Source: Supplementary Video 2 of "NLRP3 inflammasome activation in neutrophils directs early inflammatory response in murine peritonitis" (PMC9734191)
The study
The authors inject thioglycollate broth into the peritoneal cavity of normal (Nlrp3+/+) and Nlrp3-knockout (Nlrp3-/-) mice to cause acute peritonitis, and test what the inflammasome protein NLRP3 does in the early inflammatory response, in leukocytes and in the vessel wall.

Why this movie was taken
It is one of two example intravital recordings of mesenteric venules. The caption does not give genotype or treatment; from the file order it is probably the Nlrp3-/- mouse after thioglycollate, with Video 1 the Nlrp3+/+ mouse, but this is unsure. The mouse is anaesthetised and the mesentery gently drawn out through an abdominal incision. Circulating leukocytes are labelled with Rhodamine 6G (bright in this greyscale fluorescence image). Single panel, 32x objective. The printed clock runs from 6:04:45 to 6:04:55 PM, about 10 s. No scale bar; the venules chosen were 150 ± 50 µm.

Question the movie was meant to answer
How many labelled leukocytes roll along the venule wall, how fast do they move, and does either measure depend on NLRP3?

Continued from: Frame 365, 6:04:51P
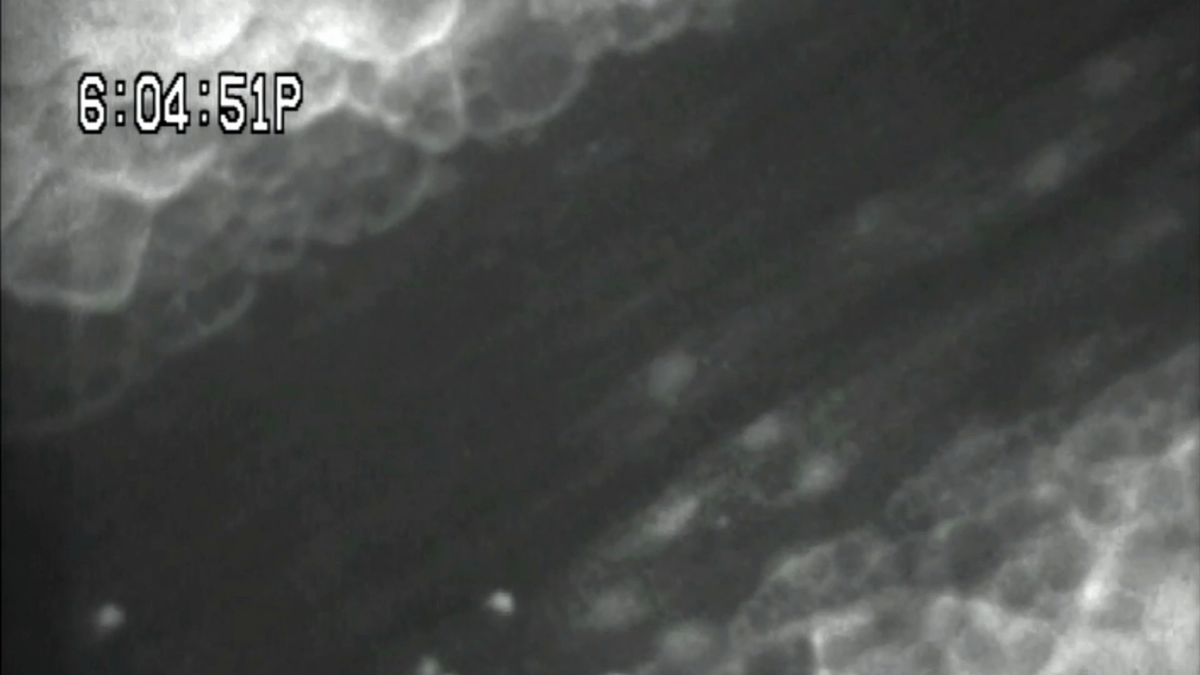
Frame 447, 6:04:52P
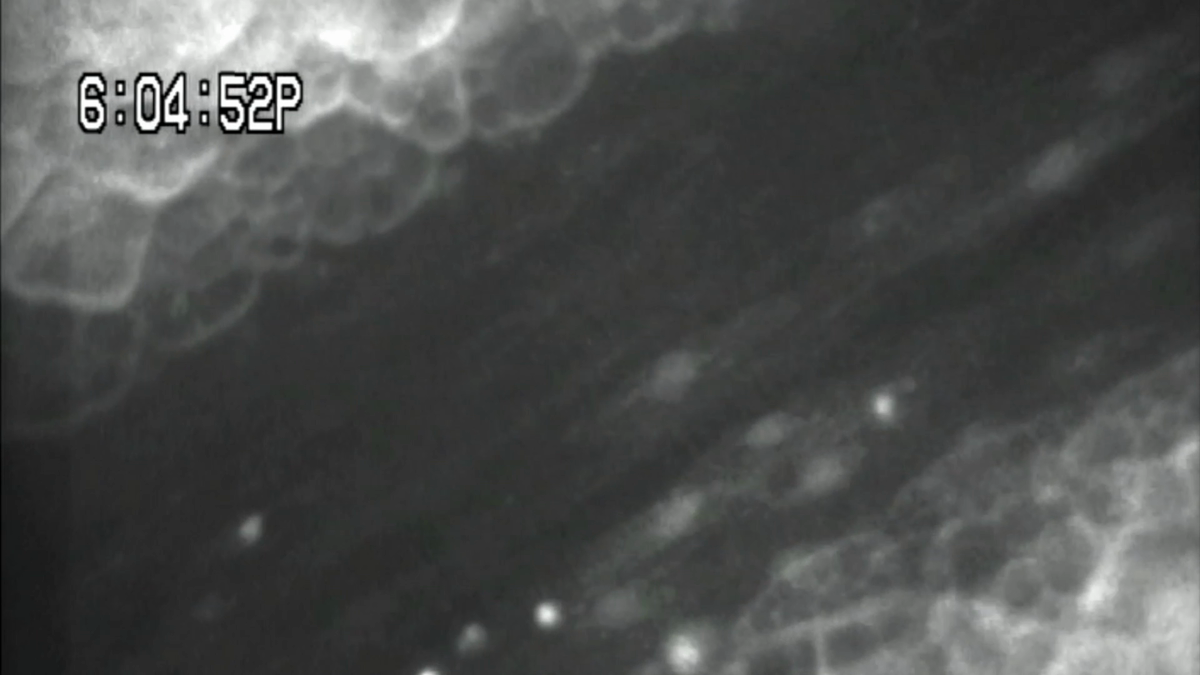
The wall is now holding more leukocytes at once: three more bright cells enter upstream on the fat-bank side and none leaves, so arrivals briefly outpace departures. Six move in view, too brief a rise to show that recruitment is increasing. Two neighbours only a few cell diameters apart differ, one covering about four diameters and the other about two, so local flow alone explains little; their bond numbers or selectin ligands probably differ.

One roller creeps, then tears loose in two skips. The first carries it about eight diameters, to among the stationary patches, where it becomes compact and nearly stops for a fraction of a second; the second adds about five before it almost stops again. It repeats the skip-and-recapture behaviour seen before, with one recapture beside the patches but no lasting arrest there. Meanwhile the roller on the vessel's far-upstream side accelerates, making most of its six-diameter run late, over nearly still tissue.

The leukocyte closest to the fat creeps beside a broad patch. Its image is broader and softer than the other cells', so it probably lies at a different depth and is not certainly rolling on the same stretch of wall. Its slow travel is too short to call adhesion.

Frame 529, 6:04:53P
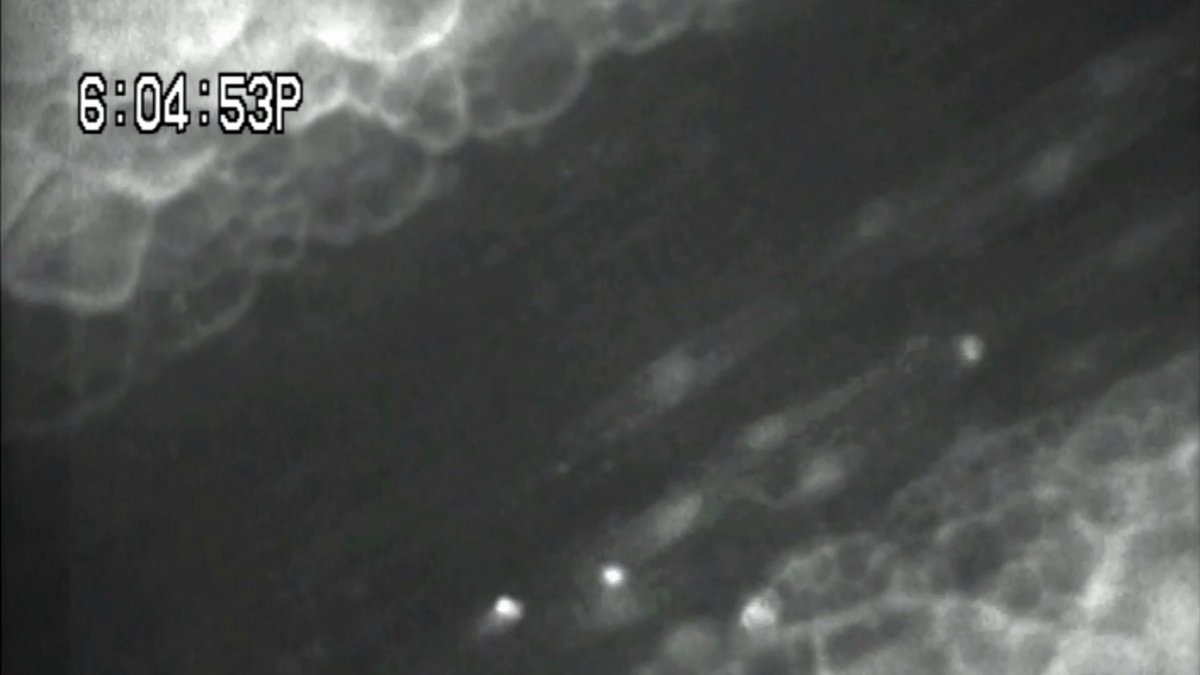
The venule wall loses two of its six moving leukocytes in turn, so the earlier rise in number is interrupted. The far-upstream leukocyte breaks away first: it covers about 12 cell diameters in a third of a second, is slowed into a compact spot for a similar time, then streaks on downstream and is lost from view well inside the vessel. The dim roller creeps three diameters, nearly catching its brighter neighbour, then dims and breaks away as a faint streak that runs past the stationary patches toward the compact roller far downstream. Probably their last selectin bonds failed and flow near the wall swept them on.

The other four advance about three to four diameters each over nearly still tissue. Their advances come in repeated small surges, often together, which fits pulsing flow. The dim cell goes while its neighbour is almost stationary, so its own weak grip is the likelier cause of its release.

The newest roller, bright and about one and a half times as long as wide, swings through roughly a quarter-turn as it creeps; it may be two touching leukocytes or one elongated cell.

The leukocyte nearest the fat moves on, uncovers a broad stationary patch and passes behind the tip of the fat lobule, where its outline turns angular; its creep was not arrest.

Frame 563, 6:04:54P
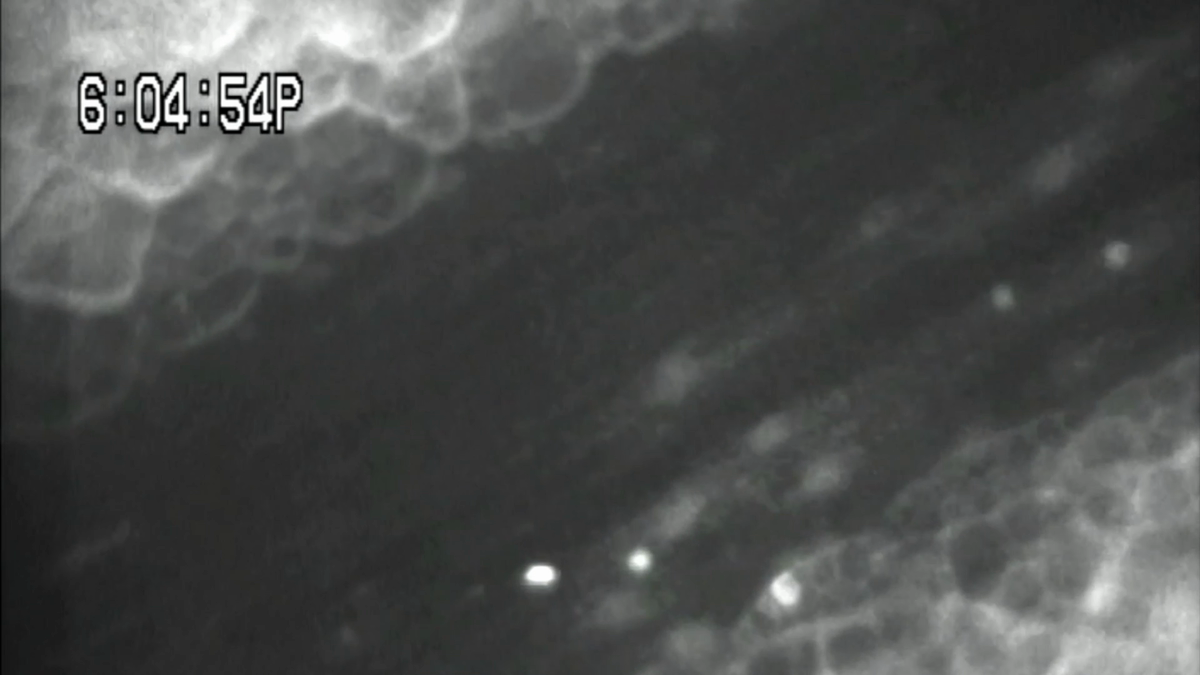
The wall recaptures a leukocyte that had been swept downstream. It becomes compact about one cell diameter beside the downstream roller, at the end of the streak left by the dim roller, so it is probably that cell, held again after a run of some 20 diameters; a separate, newly landed cell is less likely. The two creep side by side, dimming and smearing, until one, probably the original roller, jumps about five diameters while its companion moves less than half. Neighbours in almost the same flow thus let go separately, which favours cell-by-cell bond failure.

The upstream elongated roller, briefly foreshortened and smeared as it stepped forward, regains its full length and brightness and keeps that shape even when nearly still, so motion smear does not explain it. It may be two touching leukocytes; in other studies, flowing neutrophils use L-selectin and PSGL-1 to tether to and roll on one another (PMC5437312). No joining is seen.

The three upstream leukocytes nearest the fat cover two diameters or less. The rollers nearly pause together mid-interval, which suggests pulsing flow. A dim new cell creeps in at the upstream edge. None shows lasting arrest. The cell behind the fat lobule changes outline from frame to frame while hardly moving, probably because droplets distort its image.

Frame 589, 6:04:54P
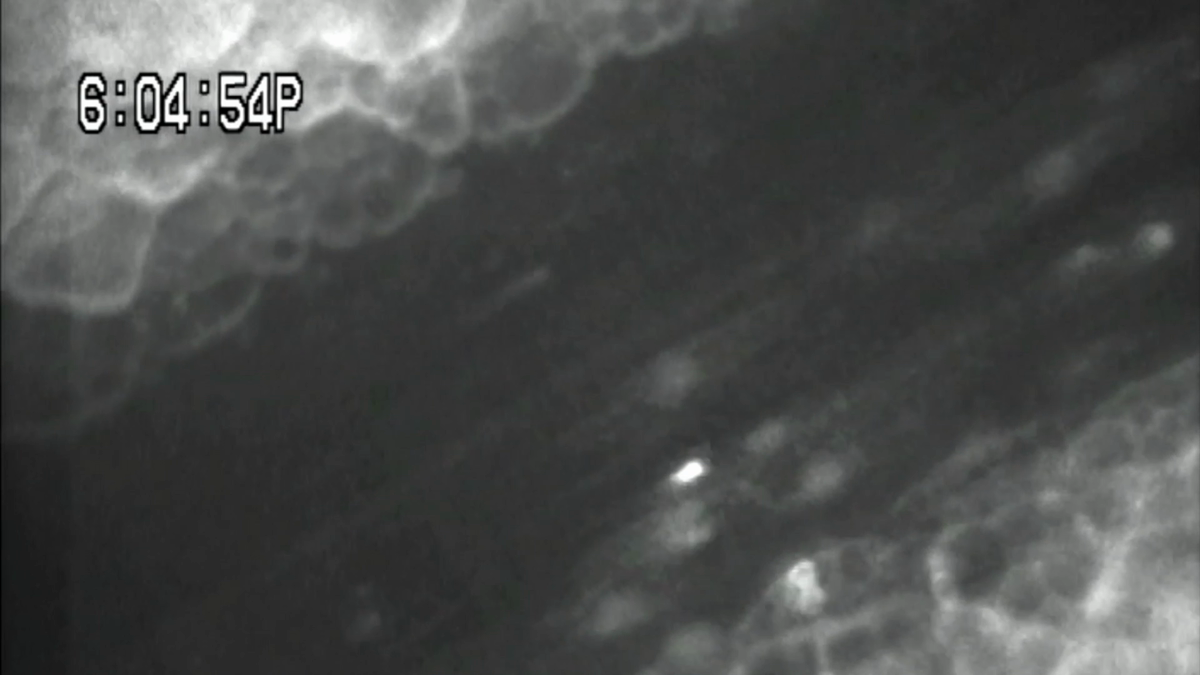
The wall now grips neighbouring leukocytes very differently. The elongated roller covers about seven cell diameters and overtakes its compact neighbour, which gains roughly one, then dims and starts to smear across a stationary patch as it breaks away. The elongated body changes orientation as it goes, from along the vessel to more crosswise and back, shortening for an instant between. Such turning fits two cells tumbling together, or one elongated cell. A pair would reach further into the flow and feel more drag, which could explain its speed, but no seam or separation confirms it.

The leukocyte behind the fat lobule stays almost still, then its compact image becomes waisted into two unequal lobes. Beyond it, a bright crescent appears along the edge of another fat cell, probably a second leukocyte seen through fat. Droplets acting as small lenses (PMC9188595) would distort both, so neither shape shows spreading. Downstream, the companion left behind earlier advances about four diameters against its partner's one to two, so it too has been released without arresting.

Nearer mid-vessel, a faint streak travels some 20 diameters in half a second, showing faster flow away from these rollers. A dim cell still creeps near the upstream edge. Shared pulses cannot explain such different distances.

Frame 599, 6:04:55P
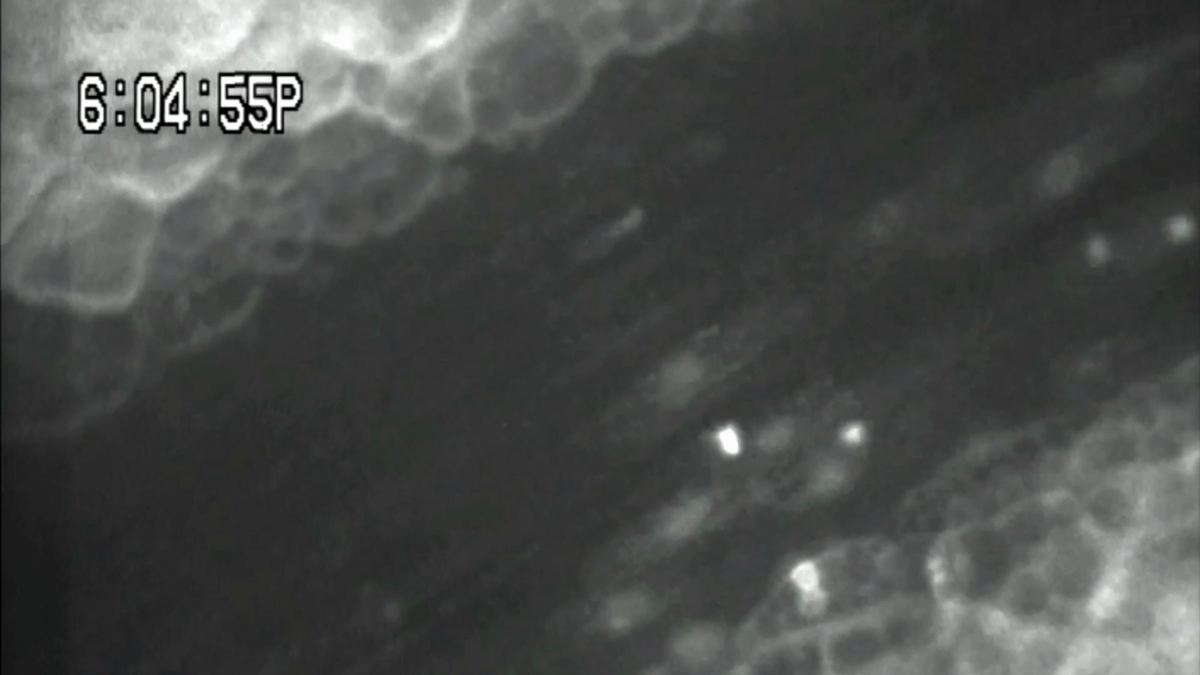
The wall now reverses the order of the two neighbouring leukocytes. The compact one, hidden against a stationary patch, pulls away as a smear, passes its elongated neighbour, and after about seven cell diameters is compact and almost still. This is probably another skip and recapture by selectin bonds. The elongated body covers only about two diameters, mostly early on, and turns roughly a quarter-circle without losing its length, which rules out motion smear. Its side nearer mid-vessel swings forward, as expected where flow is faster away from the bank. A touching pair or one elongated cell still fits.

The mid-vessel streak slows, covering about five diameters with its slowest travel mid-interval, so it is probably a dim leukocyte briefly touching the wall out of focus, not free in faster flow as I suggested. The downstream pair gain about one diameter or less.

The leukocyte behind the fat lobule keeps its place and its two-lobed image, and the crescent beside the next fat cell persists. Both shapes follow the fat-cell edges around them, so distortion by overlying droplets fits better than motion blur, though squeezing through a fat capillary is also possible. So short a stop cannot establish adhesion.

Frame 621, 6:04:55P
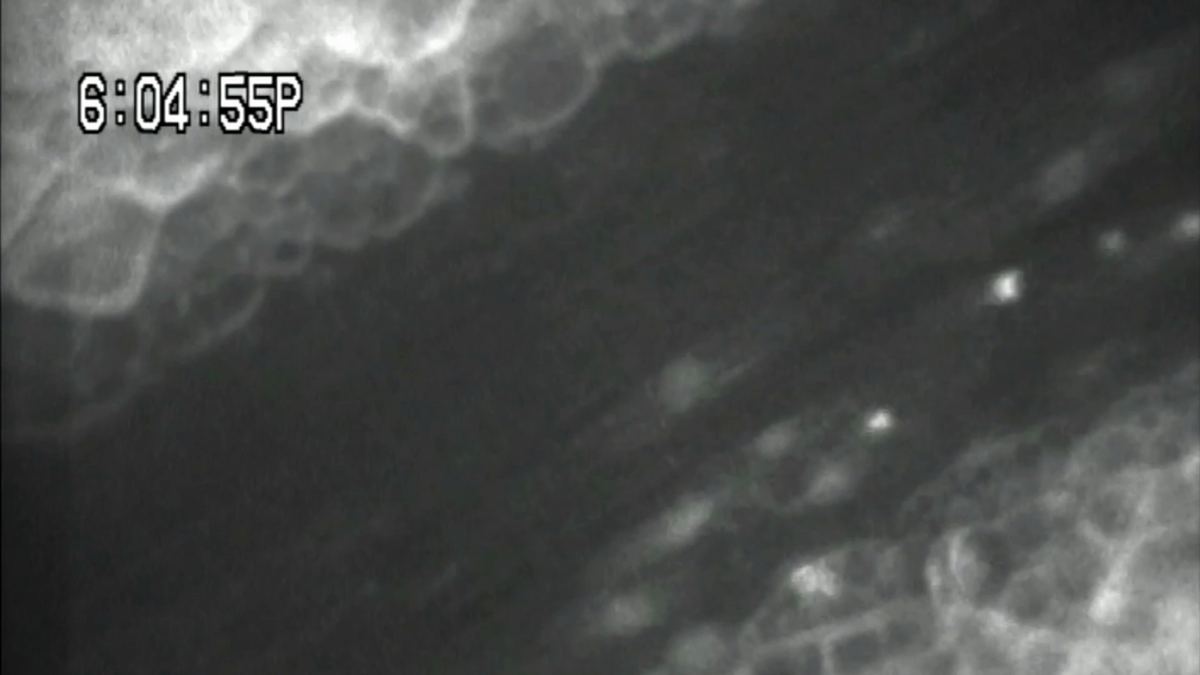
The wall loses its hold on the elongated leukocyte, reversing the order of the two neighbours once more. It creeps at first, dims and smears, then sweeps about 13 cell diameters downstream in a quarter of a second before slowing to a bright, more compact spot: another probable skip and recapture. Its compact neighbour advances only about one diameter and the downstream pair less, so a shared flow pulse cannot explain the run. Nothing separates from the elongated body under this pull. That fits one elongated cell or a tightly bound pair turning end-on; the compact view alone cannot choose between them.

The mid-vessel leukocyte turns compact and almost pauses for a moment, supporting wall contact, then is released and streaks about 12 diameters on before it is lost.

The image of the leukocyte behind the fat lobule shrinks, dims and begins to break up, while the crescent beyond it doubles. Both are what droplets would do to cells passing behind them; spreading is not shown.

Across these ten seconds, cells repeatedly slip and are caught again, with no proven adhesion. Whether NLRP3 alters this balance needs the matched recordings and counts.

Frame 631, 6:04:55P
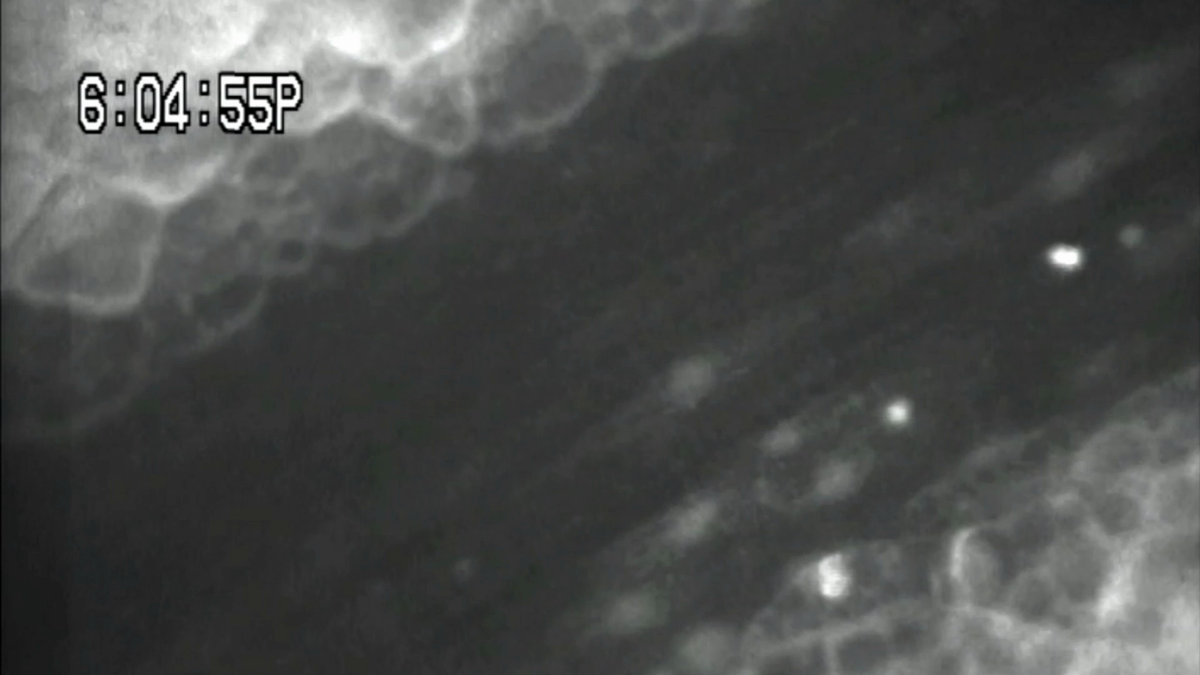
The wall brakes the elongated leukocyte again, completing the recapture suspected earlier. It smears over its first step, then slows sharply and nearly stops, covering about two cell diameters relative to the tissue. As it slows, its bright, elongated, faintly two-lobed profile returns and tilts, at the same length and width as before the run. An end-on view during the run therefore explains the compact spot well, and a tightly bound pair fits at least as well as one elongated cell.

Its compact neighbour and the trailing cell downstream gain less than one diameter each, while the leading cell leaves the field. Far upstream, the dim leukocyte that has been creeping in for well over a second ends a short smeared step and is compact again, moving little more than the tissue: probably another, smaller slip and recapture.

The image of the leukocyte behind the fat lobule splits in two; the upstream part fades and the downstream part brightens, so the cell seems to advance by about one diameter. Passage behind successive droplets would give such a handover. The crescent at the neighbouring fat cell meanwhile loses its upstream arc and keeps the downstream one. Both cells are therefore moving slowly downstream rather than arrested.

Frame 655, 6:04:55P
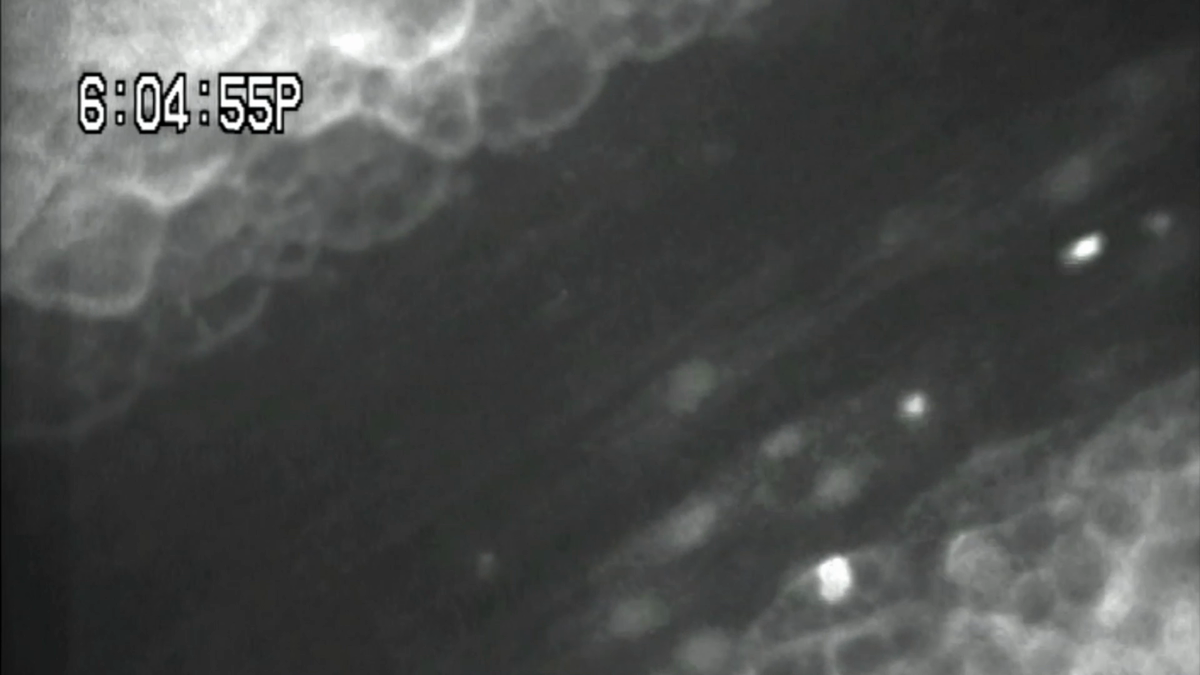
The wall keeps a firm, similar grip on the leukocytes in flow: the elongated one, its compact neighbour, the dim cell ahead and the dim one far upstream each creep about one cell diameter or less against the tissue. Most of this comes early, followed by a near-pause, so shared flow probably sets the rhythm while enough selectin bonds prevent skipping. The upstream dim cell's slow travel supports wall contact.

The elongated body swings from oblique to nearly parallel with the vessel axis without changing length, making a small step at the end. This is opposite to the turn expected if faster flow pushed its mid-vessel side forward. Probably bonds hold its upstream end while drag aligns the rest, though out-of-plane tumbling could look similar. One cell or a tight pair remains unresolved.

The leukocyte behind the fat lobule makes no clear advance, and its image settles into a single bright body. At the neighbouring fat cell the crescent fills out into a soft rounded profile, as the earlier one did in the opposite bank: probably a second leukocyte passing behind fat. Their outlines are set partly by the fat, so neither shape nor this short stop shows spreading or adhesion.

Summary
Inflamed venules catch passing leukocytes with selectin bonds that form and break quickly, so the cells roll slowly before chemokine-activated integrins can arrest them. Molecular steps here are inferred; the movie shows only motion. At 6:04:45 three Rhodamine 6G-bright leukocytes roll. Between 6:04:45 and 6:04:47 one skips ahead, and two then nearly stop but move on within a second. From 6:04:48 to 6:04:51 two cells tear loose, are slowed again and leave the field as three new rollers enter. Six are present by 6:04:52; two break away by 6:04:53, one of them probably being recaptured some 20 diameters downstream. From 6:04:54 an elongated body and its compact neighbour repeatedly overtake each other. Slow rollers tend to surge together about 1.8 times a second, the same rhythm at which the tissue moves, so breathing or another body rhythm probably pulses the flow; uneven frame timing is unlikely, because the printed clock advances evenly. Large skips do not follow that beat reliably, and neighbours let go separately, which points to each cell's own bond number or local shear. On both sides, glows also travel slowly behind the fat and change shape with the droplets over them, probably leukocytes seen through fat. Leukocytes pass through with little sign of accumulation; none shows proven adhesion, and none is seen crossing the wall.

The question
The movie answers this partly. About ten bright leukocytes appear in ten seconds, with three to six usually in view (6:04:45, three; 6:04:52, six); dim cells and one lying behind fat make the total approximate. Ordinary rolling covers about three cell diameters per second, perhaps 20–25 µm/s for cells about 7 µm wide. Skips cover ten or more diameters in about a third of a second, briefly several hundred µm/s, close to the speed of unbound cells near the wall. Without a scale bar the µm values are rough. The companion recording, Video 1, holds about 30 bright cells in view, rolling at about half this speed on screen. That difference is large and, if Video 1 is the Nlrp3+/+ mouse, fits fewer and faster rollers without NLRP3. But genotype and treatment are not stated, each recording shows one venule, and flow was not measured, so dependence on NLRP3 is not established here.

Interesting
First, leukocytes alternate creeping with skips and recapture, clearly at 6:04:48–6:04:51. This could mean few bonds per cell, near the limit of stable rolling. I am confident of the motion, less of the cause. High-speed tracking with measured shear and graded P- or E-selectin blockade would test it.

Second, a bright body about one and a half times as long as wide turns repeatedly, looks short end-on and then regains the same length (6:04:53–6:04:55). It could be a leukocyte pair, implying capture of one cell by another, or one elongated cell. Its constant shape argues against a cell stretched by flow, but confidence is low. A nuclear dye with faster confocal imaging would count cells; blocking L-selectin or PSGL-1 would test pairing.

Third, rollers and broad stationary patches favour the same side of the venule. The patches might be emigrated leukocytes marking a selectin-rich stretch, or merely dye-loaded wall cells; focus, overlying fat or upstream branching could also bias what is seen. The asymmetry is fairly clear, its meaning uncertain. Z-stacks with Ly6G, pericyte and P-selectin labels would separate these.

